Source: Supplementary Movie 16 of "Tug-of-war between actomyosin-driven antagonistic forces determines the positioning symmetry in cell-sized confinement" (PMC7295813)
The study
The authors enclose actin-intact cytoplasmic extract from metaphase Xenopus laevis eggs in water-in-oil droplets lined with a phospholipid monolayer (egg PC), as a cell-free model of how actin and myosin position structures inside a confined space. Droplets are slightly flattened between PDMS-coated glass; nocodazole removes microtubules. Organelles and other material gather into a round body the authors call the "cluster". There is no real nucleus or living cell.

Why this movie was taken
It belongs to a set in which proteins that alter the bulk actin network are added. Here it is gelsolin (300 nM, constitutively active mutant), which severs actin filaments. Left, yellow: TMR-LifeAct fluorescence, which reports actin filaments. Right: bright field of the same droplet. Images are epi-fluorescence at 20 °C; the methods give one frame every 3 s, and the printed clock runs from 0:00 to 3:00 (m:s). What time zero marks, the droplet size and the scale bar length are not stated in the text available.

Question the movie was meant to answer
With gelsolin added, how do actin and the cluster behave over time, and where is the cluster in the droplet?

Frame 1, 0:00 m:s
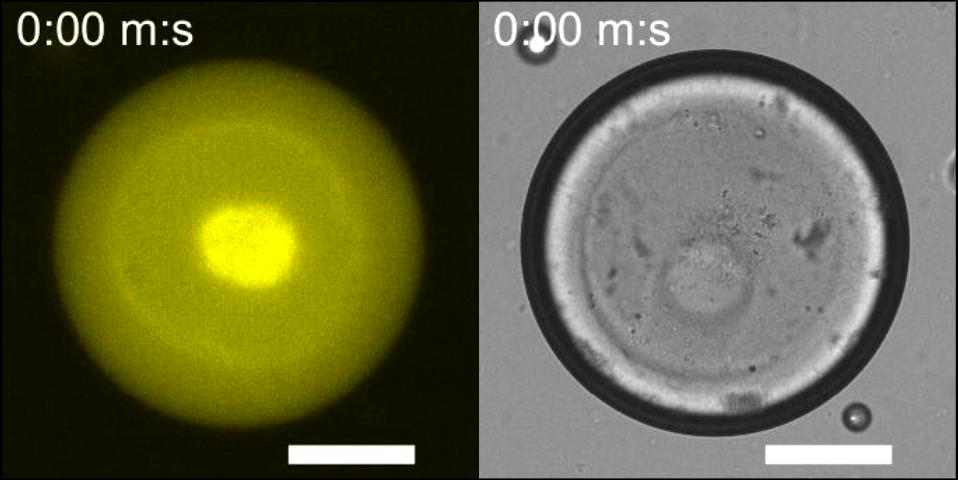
This droplet is a stripped-down cytoplasm: metaphase egg extract with its own actin, myosin and organelles, enclosed by a passive lipid monolayer. With nocodazole removing microtubules, actomyosin is the main candidate for moving the cluster. In such extract droplets, periodic actin waves start near the boundary and carry material inward, favouring a central cluster, while contractile actomyosin bridges from cluster to boundary can drag it to the edge (PMC13639344). Constitutively active gelsolin cuts filaments, so the experiment asks whether a less connected bulk network still contracts, and where the cluster then sits.

One contraction is already under way: a faint closed LifeAct ring stands at about 0.65 of the droplet radius, concentric with the boundary. An actin-rich core has also formed, only about 0.05 of the droplet radius from the centre, but in bright field the granules over it, probably organelles, are still loose, so the cluster is not yet compact. A smooth round body lies slightly off to one side; whether it belongs to the cluster is unclear. No actin bridge reaches the boundary. LifeAct is otherwise nearly featureless, and its dimming toward the edge may simply reflect a thinner droplet. One frame cannot show which way the ring is moving.

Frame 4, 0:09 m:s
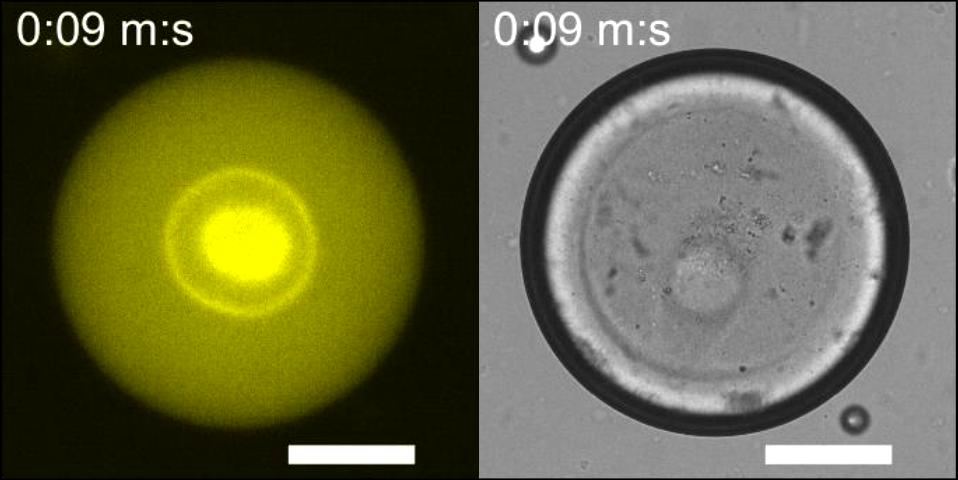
The bulk actin is contracting inward, so a gelsolin-treated network can still transmit enough tension to act over much of the droplet. A closed LifeAct ring closes around the cluster, its radius falling from about two-thirds of the droplet's to about two-fifths in 9 s. Each 3 s step removes a roughly similar fraction of that radius, so the ring slows as it shrinks, as expected if myosin shortens the network at a near-uniform rate. The ring narrows and brightens, consistent with filaments being compacted.

The contraction hauls material with it. Several granule clumps travel inward beside the ring, one from about 0.58 to 0.41 of the droplet radius between 0:03 and 0:09, almost matching the ring's own pace. That favours real shortening over a travelling wave of assembly. Some clumps trail just outside the ring, so network is moving there too. Blurred dark patches do not move, probably because they are stuck outside the network. LifeAct remains strong behind the ring, so actin is probably regrowing there, though the probe's unbound pool also contributes.

The cluster barely moves: the ring is centred near the droplet centre and the cluster sits slightly to one side within it.

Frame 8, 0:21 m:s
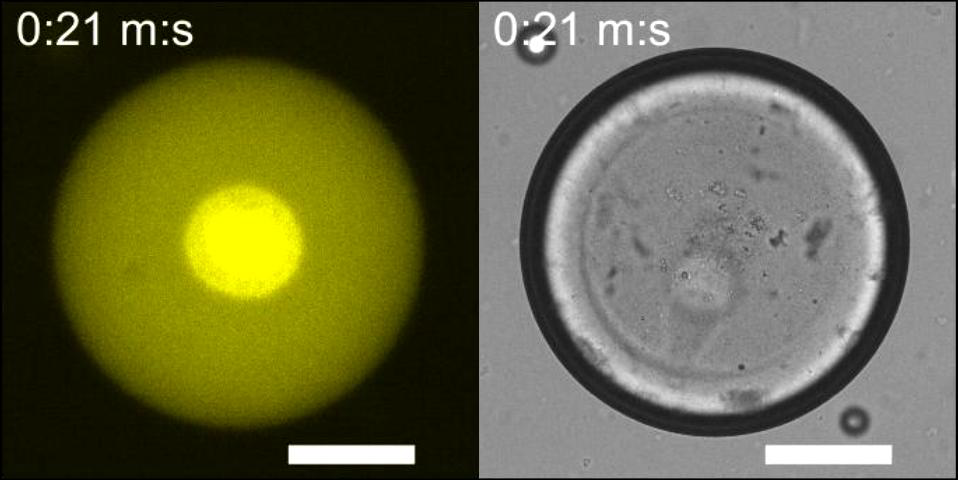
The contracting actin shell has now closed onto the cluster and is slowing sharply against it. From 0:09 to 0:21 its radius falls only from about 0.41 to 0.31 of the droplet's. The loss per 3 s step drops from about 10% to about 3%, so the near-uniform shortening rate in the earlier note no longer holds. Probably the compacted network and the material packed inside it now resist myosin's pull, though local exhaustion of the contraction could also slow it.

The gap between shell and cluster fills with LifeAct until the two form one nearly uniform disc, as expected if actin is being concentrated there, while the saturated core hides changes inside it. The granule clumps that rode with the ring slow down with it, one moving from about 0.41 to 0.30 of the droplet radius, so they are probably held in the same shortening network. The blurred dark patches still stay put.

Outside the disc, LifeAct remains smooth without an obvious depleted zone, and no second ring is clear yet. The cluster stays near the droplet centre, with the contraction converging around it.

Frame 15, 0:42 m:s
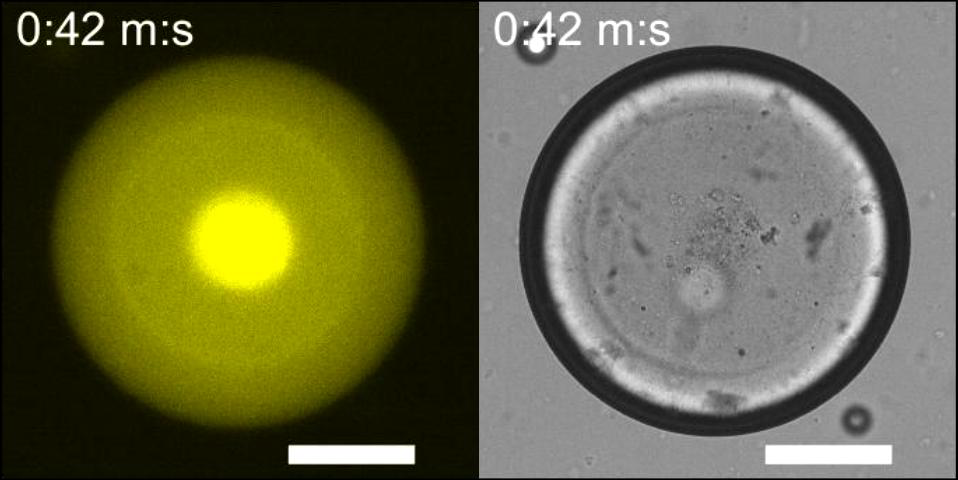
A second contraction has started near the droplet boundary and is already on its way inward, while the first finishes compacting around the cluster. Averaged around the droplet, LifeAct in the bulk creeps up by about 1–2% after the first ring passes, as expected if filaments are regrowing. A very faint ring then stands at about 0.83 of the droplet radius at 0:36, 0.76 at 0:39 and 0.65 at 0:42, with a slightly dimmer zone left outside it. The ring seen at 0:00 had that same radius, so contraction recurs after about 42 s. In other work on these droplets, such waves probably begin with actin assembly under the boundary followed by myosin accumulation (PMC13639344). The interval is not a mark of gelsolin: rings in the study's untreated control droplets recur after about 41–42 s.

The inner disc keeps shrinking by about 2% per step, to about 0.27 of the droplet radius. Nearby granules draw inward with it, supporting real compaction, although edge disassembly could contribute. The cluster remains central. The smooth round body shrinks steadily and drifts slightly outward, independently of the disc, so it is probably not the cluster's boundary.

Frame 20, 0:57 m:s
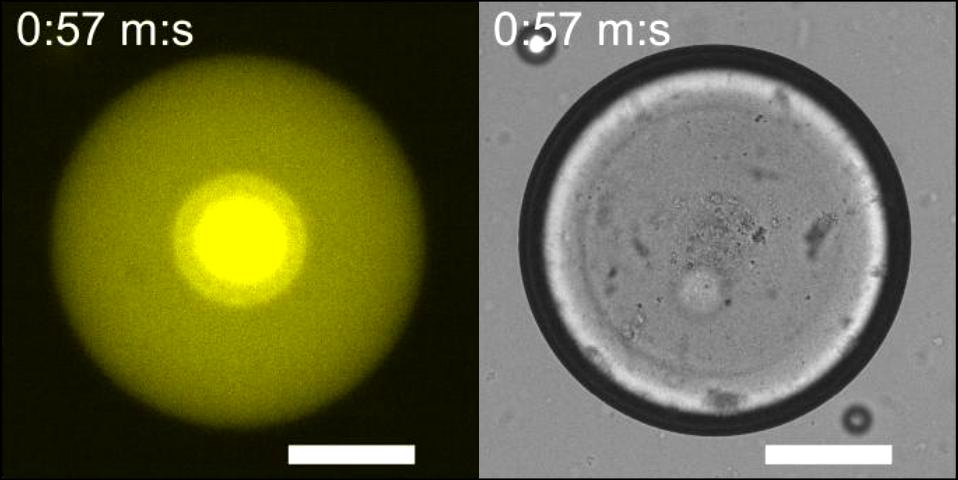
The second contraction repeats the first one's course, which supports a cycle of about 42 s, but its ring is fainter. The LifeAct ring closes from about 0.67 of the droplet radius at 0:42 to 0.43 at 0:51, matching the first ring's course from 0:00 to 0:09, and reaches 0.36 by 0:57. At 0.4 of the radius, its excess over the surrounding signal is about a quarter lower than the first ring's, so it probably compacts less actin. Its loss per step falls from about 16% to 7%, before it meets the saturated core. Slowing therefore does not require contact with the core, as I implied at 0:21; probably the network stiffens as its filaments crowd together.

One dark granule just inside the ring is carried inward with it, from about 0.6 to 0.3 of the droplet radius, as clumps were in the first cycle. This again favours real contraction over an assembly wave. Other dark patches stay fixed, probably stuck near the boundary.

LifeAct rises between ring and core as actin concentrates, while outer LifeAct remains smooth, as expected if actin is renewed there. The inner core shrinks only slightly, and the cluster stays near the centre.

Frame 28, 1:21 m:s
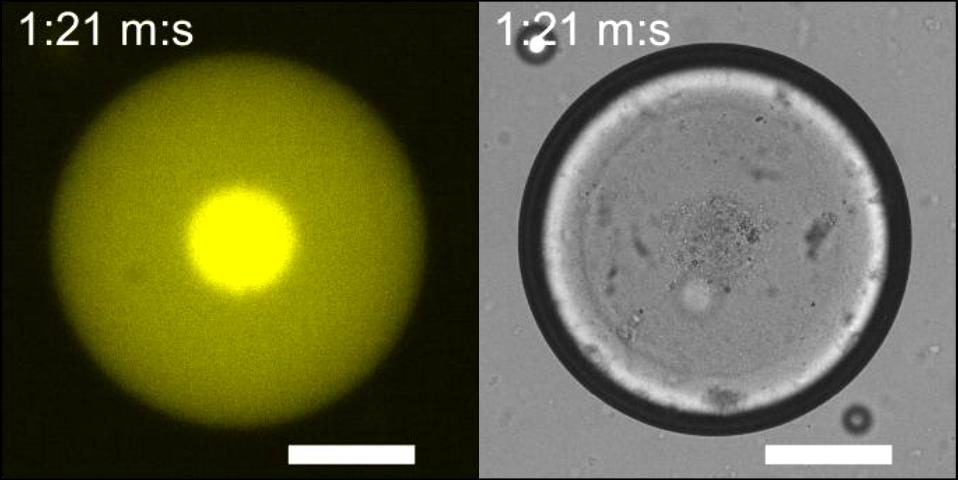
The second contraction has merged with the core and is now compacting slowly, repeating the first cycle's end. The LifeAct shell shrinks from 0.36 of the droplet radius at 0:57 to about 0.32 by 1:06, by which time it and the core form one disc, then creeps to about 0.29 by 1:21, losing only 1–2% per step. Probably the crowded network resists further shortening while edge filaments disassemble, though saturation hides turnover inside.

Each contraction delivers material to the cluster: granules around it draw closer, and it looks denser in bright field. The smooth round body does not follow them. It keeps shrinking, by about a fifth in diameter over this interval, and drifts outward at a steady rate whether a ring is passing or not, so actomyosin is probably not moving it. It may be an oil pocket trapped against the droplet's surface and draining away; similar shrinking bodies lie in untreated droplets of the same study.

Outer LifeAct stays smooth, with no third ring yet. That suits a bulk network still rebuilding; a 42 s cycle predicts a ring at about 1:24. The cluster remains near the centre.

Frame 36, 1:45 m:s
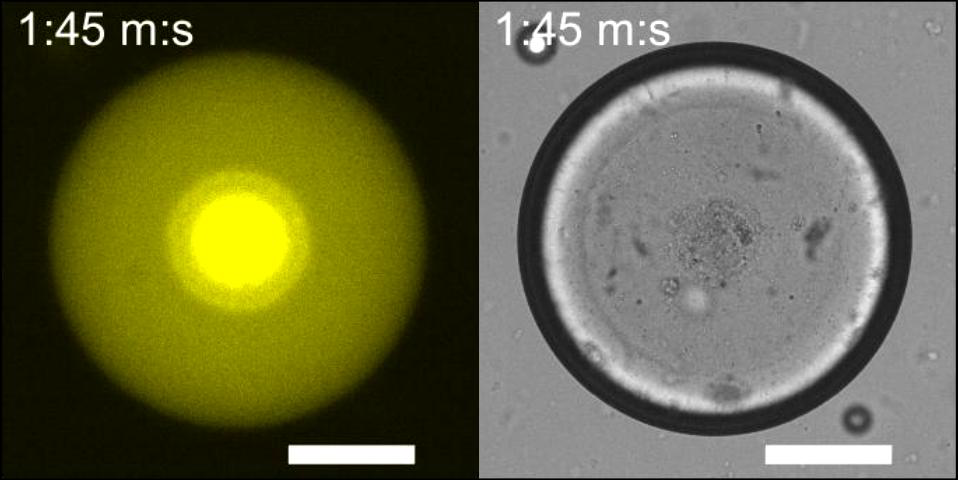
The bulk network is contracting a third time, but later than the 42 s cycle I predicted. Averaged around the droplet, a barely detectable ring leaves the outer zone at about 0.8 of the radius at 1:24, roughly 47 s after the second ring stood there. A very faint one is visible near 0.65 at 1:30, then closes to about 0.56 at 1:33, 0.41 at 1:42 and 0.39 at 1:45. The lag grows to about 50 s by the time it reaches the core, so this ring both starts later and travels more slowly, and it is fainter than the second. Probably less actin has been rebuilt or connected for myosin to pull on, perhaps because more is held in the core. Energy loss is a weaker explanation, since such extracts carry an ATP-regenerating mix that sustains waves for over two hours (PMC13639344).

A granular clump outside the cluster barely moves until the ring forms, then travels inward just within it, from about 0.65 to 0.35 of the radius. The network therefore captures and hauls cargo in pulses, while nearby dark patches stay still and the smooth body goes on shrinking.

The core shrinks slightly, from 0.29 to 0.27, and the cluster remains near the centre, with tension converging around it.

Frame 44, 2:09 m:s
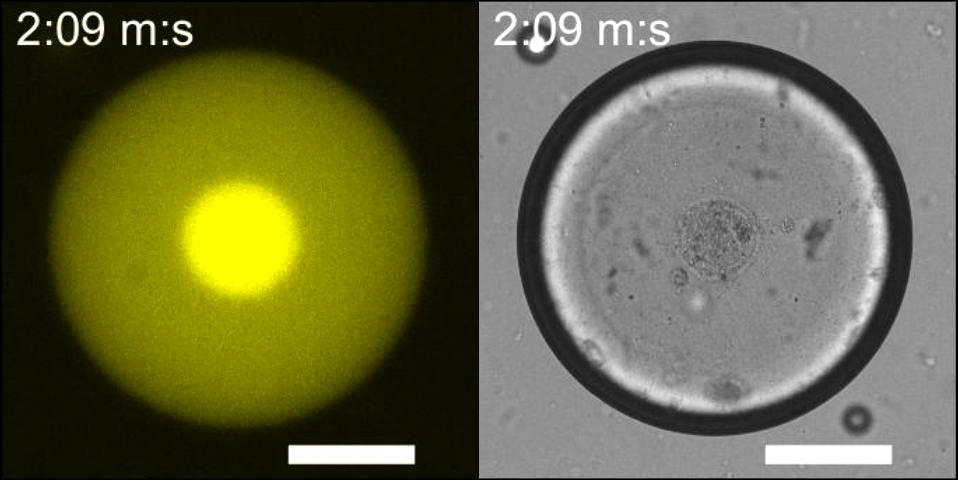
The third contraction has now merged with the core, but its compaction is slower than in the first two cycles. The LifeAct shell shrinks from 0.39 of the droplet radius at 1:45 to about 0.34 by 1:57, when it and the core form nearly one disc, then creeps to about 0.32 by 2:09. Shrinking from about 0.41 to 0.32 took roughly 12 to 15 s before and takes nearly 25 s here. A longer wait followed by slower closure suggests that the whole machinery is weakening, or that accumulated core material resists more strongly; these frames cannot separate the two.

The captured clump just inside the shell is carried to the disc's edge. Another clump, just outside that edge, also drifts inward, so some network probably trails behind the bright shell or tethers the clump to it. The cluster tightens into a rounder, better-defined body and stays near the centre, while the smooth body hardly moves. Outer LifeAct stays smooth, with no fourth ring yet, as expected for a bulk still rebuilding.

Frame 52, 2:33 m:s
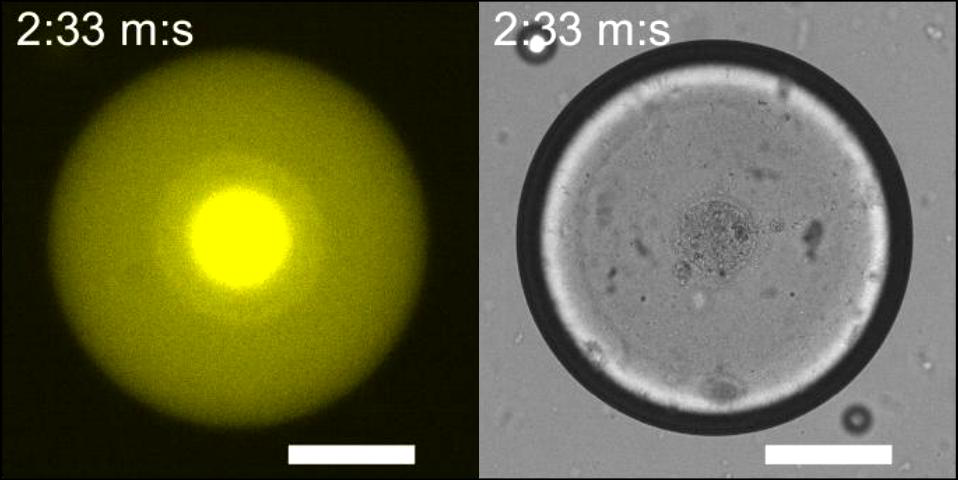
A fourth contraction has begun, so the bulk network with gelsolin can still rebuild and pull inward, but it starts later, moves more slowly and is the faintest so far. To the eye LifeAct outside the core stays almost featureless through 2:24, yet averaged around the droplet a weak ring already stands at about 0.73 of the radius at 2:18 and 0.57 at 2:24. It is then clear at about 0.49 by 2:30 and 0.45 by 2:33. It crosses the outer zone about 51 s after the third ring, and roughly 53–54 s behind it nearer the core, after earlier gaps of about 42 and 49 s. From about 0.47 of the radius, the second ring lost about 0.065 in 3 s, the third about 0.05 and this one about 0.04. Both rebuilding and shortening have therefore slowed. A sparser or less connected network, with less actin to gather, could explain both.

Meanwhile the core compacts from 0.31 to 0.27 of the radius, matching its size before earlier deliveries. Disassembly therefore probably balances each new load, which weakens my suggestion that accumulated material slows closure, though saturation hides changes in density. Clumps at the core's edge follow it inward, while the smooth body barely moves and is now small. The cluster remains central.

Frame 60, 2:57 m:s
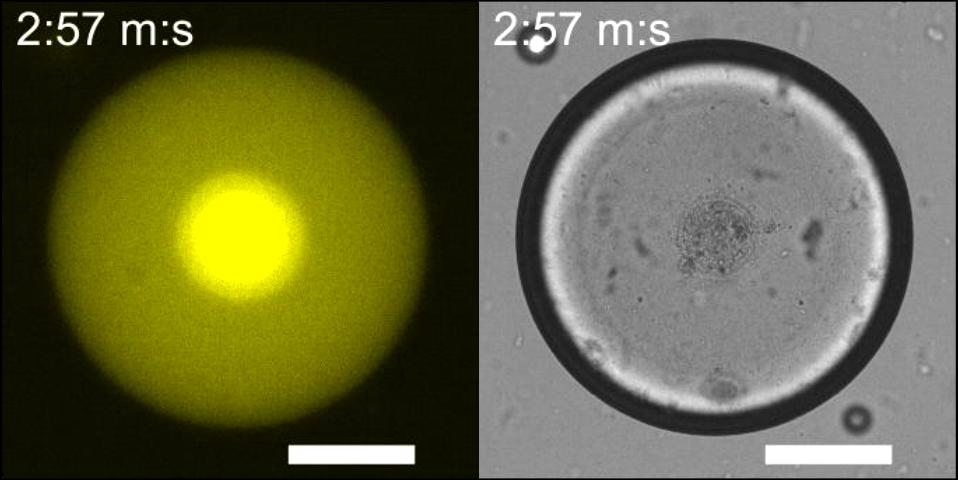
The fourth contraction is compacting onto the core, and this phase is now the slowest of the series. The LifeAct shell falls from about 0.44 of the droplet radius at 2:33 to 0.40 at 2:36, then only to about 0.34 by 2:57. From about 0.41, the first shell reached 0.31 in 12 s; this one is still larger after about 20 s. Its contrast at 0.4 of the radius is also less than half the first ring's. Less actin per contraction, weaker myosin pull or a stiffer crowded network are all possible, and LifeAct alone cannot separate them.

The space between shell and core brightens as actin is concentrated there, while the core barely changes size, though saturation hides its density. The clumps beside the cluster edge inward into its rim, whereas the larger dark patches stay put. The cluster remains near the centre: gelsolin at this dose has abolished neither periodic contraction nor central positioning. Outer LifeAct is smooth, without a fifth ring; lengthening gaps would place it after this clip ends.

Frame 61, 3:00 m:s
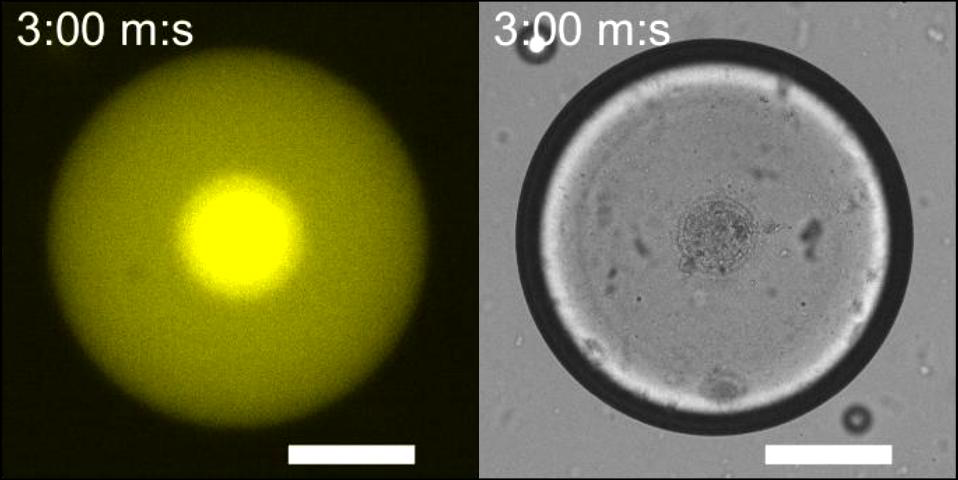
The fourth contraction is finishing as its shell merges with the core, and little else changes in these 3 s. The LifeAct disc shrinks by only 1–2%, the slow late rate of earlier cycles, while its bright centre keeps its size. Outer LifeAct remains smooth with no distinct fifth ring, so the bulk is probably still rebuilding. The cluster holds its place near the centre with clumps at its rim, and the larger dark patches outside stay put.

Over three minutes, actin in this droplet contracts in discrete, lengthening cycles, with gaps of about 42, 49 and 54 s, each converging around a central cluster. Near-symmetric inward tension is the likeliest reason it stays there, although nothing displaced the cluster to test a restoring force. Gelsolin does not create the pulsing: two untreated control droplets of the same study show the same closed rings around a central cluster, with gaps that also lengthen (about 42 then 46 s in one; 41, 46 and 48 s in the other). Whether gelsolin adds to the slowing cannot be judged from so few droplets.

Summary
The extract's actin, probably pulled by myosin, repeatedly contracts inward and gathers material into the cluster. Closed LifeAct rings begin faintly near the boundary and stand at about two-thirds of the droplet radius at 0:00, 0:42, 1:30 and 2:21. Each closes quickly, slows as it compacts, and merges with the actin-rich core. The last is nearly merged at 3:00. Gaps lengthen from 42 to about 49 and 54 s, travel and late compaction slow, and ring contrast falls to less than half. LifeAct outside the core creeps up slightly between rings, so the bulk network probably regrows before each pull, though unbound probe adds to that signal. Granule clumps ride beside the rings from the first cycle on, almost at the rings' pace, which favours real contraction over a travelling assembly wave.

The actin core exists at 0:00, but the bright-field granules are loose. By 1:21 they are denser, and by 2:33 they form a compact, round, central body. The cluster therefore matures during the movie, probably through repeated deliveries.

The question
With this dose of gelsolin, bulk actin still contracts, as repeated closed rings converging inward rather than a visibly steady flow (rings at 0:00, 0:42 and 2:33; merged discs at 1:21 and 3:00). The cluster stays near the droplet centre throughout, becoming more compact; its actin core shifts from about 0.05 to about 0.015 of the droplet radius from the centre. No actin bridge drags it to the edge. The movie answers the descriptive question clearly for this one droplet over three minutes. It only partly tells us what gelsolin does. The pulsing is not gelsolin's: untreated control droplets of the same study show similar rings, gaps of 41–48 s that also lengthen, and central clusters. In other work from these authors, gelsolin hardly changes the wave period but lets smaller droplets keep a central cluster, as expected if severing delays the bridges that pull it outward (PMC13639344). This single centred droplet fits that idea but cannot test it, nor does it prove active centring, since the cluster was never strongly displaced.

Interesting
First, the contractions lengthen, slow and fade together. Actin becoming held in the core, or slower regrowth and reconnection, could explain it. Energy loss is less likely: such extracts contain an ATP-regenerating mix that sustains waves for over two hours (PMC13639344). I am confident of the trend here, and lengthening also occurs without gelsolin, but three gaps are few. Record until the rhythm settles, vary gelsolin and droplet size, and label myosin as well.

Second, nearby materials respond differently: clumps ride inward beside rings while several dark patches stay fixed. Capture may depend on size, adhesion or depth near the glass. The difference is clear; its cause is not. Test inert beads of several sizes and coatings, with imaging in depth.

Third, the smooth round body shrinks steadily from 0:00, to under a third of its first diameter, drifts outward regardless of the rings, and is barely distinct at 3:00. Similar shrinking bodies appear in other droplets of the study, untreated ones included, so gelsolin does not cause it. It could be a trapped oil pocket draining as the droplet flattens, since the droplet widens by about 3%, or a dissolving vesicle. The shrinkage is clear; its identity is a guess. Dye the oil and membranes separately, and repeat with actin assembly blocked.

